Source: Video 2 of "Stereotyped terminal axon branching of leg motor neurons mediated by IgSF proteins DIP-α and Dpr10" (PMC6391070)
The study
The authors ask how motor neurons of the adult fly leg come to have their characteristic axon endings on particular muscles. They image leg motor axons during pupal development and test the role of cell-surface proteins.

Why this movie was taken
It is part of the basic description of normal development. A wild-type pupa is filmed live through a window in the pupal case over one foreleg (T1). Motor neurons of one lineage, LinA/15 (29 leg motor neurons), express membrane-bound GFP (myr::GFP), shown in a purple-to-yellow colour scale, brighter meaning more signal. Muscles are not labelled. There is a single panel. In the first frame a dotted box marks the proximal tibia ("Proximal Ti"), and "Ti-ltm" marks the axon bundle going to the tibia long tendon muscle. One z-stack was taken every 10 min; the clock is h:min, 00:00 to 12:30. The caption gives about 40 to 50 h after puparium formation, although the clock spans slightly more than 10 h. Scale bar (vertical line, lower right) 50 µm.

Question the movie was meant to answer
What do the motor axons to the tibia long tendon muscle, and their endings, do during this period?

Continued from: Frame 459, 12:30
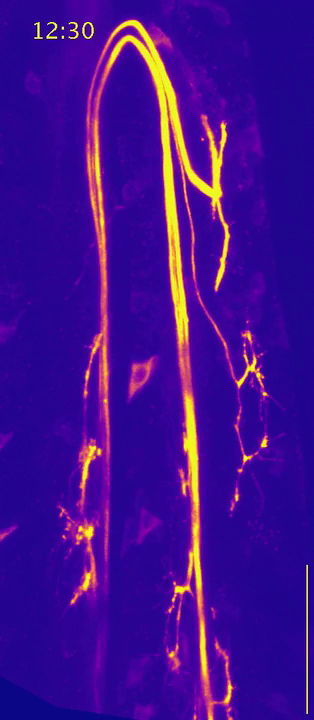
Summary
Leg motor axons leave the ventral nerve cord in a shared nerve, separate near their targets and branch on muscle. Myr::GFP shows their membrane here, but not muscle or synapses. At 00:00 route choice was largely done: the Ti-ltm bundle had left the tibial nerve, and its ending already faced two ways from a hairpin turn, with fine threads toward the joint and a process about 20 µm long running distally. From about 00:40 it sprouted short processes, and by 04:40 the joint-facing side was a brush that reached about 40 µm from 04:50 to 06:30. Through 06:40–09:00 that side alternated between brush, stalk and column, so individual sprouts were short-lived. From 09:10 it mostly held two prongs about 25–28 µm long, with only faint threads beyond. The distal process brightened from 05:20 and lengthened to about 30 µm by 07:10. It repeatedly met the thin distal branch until 07:40, and then stayed apart from it.

The nerve's arc moved roughly 80 µm and the turn about 63 µm, slowing sharply after 09:00. Labelled cells between the nerves moved up to about 30 µm the same way, so tissue movement probably carried the axons. The slowing fits other work in which the leg's external shape is almost complete by about 50 h after puparium formation (PMC11611951). Other endings in the femur and tibia kept remodelling throughout.

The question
The Ti-ltm axons stay on an established route as an intact bundle and refine an ending that already faces two directions. Fine processes sprout and are lost repeatedly, the distal side gains membrane, the joint-facing side goes from threads to brush to two prongs, and the distal process parts from the thin branch. The movie answers this partly. The axon shape changes are clear at 00:00 (hairpin with a faint distal process), 04:40 (brush), 07:00–07:20 (distal process joined to the thin branch), 08:10 (separate) and 12:30 (two prongs and a distal process). It cannot show whether each branch is a separating group of axons or side branches of single axons, whether branches touch particular muscle fibres, or whether synapses form. Mean signal around the ending nearly doubles by 07:00 and parts of it reach the top of the scale, so GFP build-up and changing depth limit claims about thickening.

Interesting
1. Two Ti-ltm branches meet in a Y from 00:20, most clearly from 02:50 to 07:20, then part for good after 07:40. They may lose adhesion to each other as each attaches to its own muscle fibres, or be drawn apart as the tissue shifts. The lasting separation is clear; true contact beforehand is not, because of projection. Label the two axon groups in different colours together with muscle, and test separation when cell-surface adhesion proteins are removed.

2. The thin distal branch repeatedly opens and rebuilds a ladder-like outline (open at 08:10 and 09:10, closed at 10:10 and 11:10, broken at 12:10, nearly closed at 12:30). Its shape closely resembles the single αTi-ltm axon in a companion movie, so the strands are probably side branches of one neuron, perhaps following two muscle-fibre edges or repelling one another. The match is by shape only. Label αTi-ltm and muscle in separate channels in this lineage.

3. Small swellings creep along the tibial nerve toward the joint, one at about 13 µm per hour from 02:40 to 05:10 and another about 45 µm between 04:30 and 05:50, faster than the arc. They could be ends of withdrawing processes, membrane swellings or motile cells. The movement is certain, the identity is not. Rounded bodies that shift beside the femoral nerve are a separate matter: hemocytes become highly motile at metamorphosis (PMC3863427), so these could be hemocytes that crawl or are carried by fluid. Label single axons and hemocytes, then ablate hemocytes and see which moving objects remain.

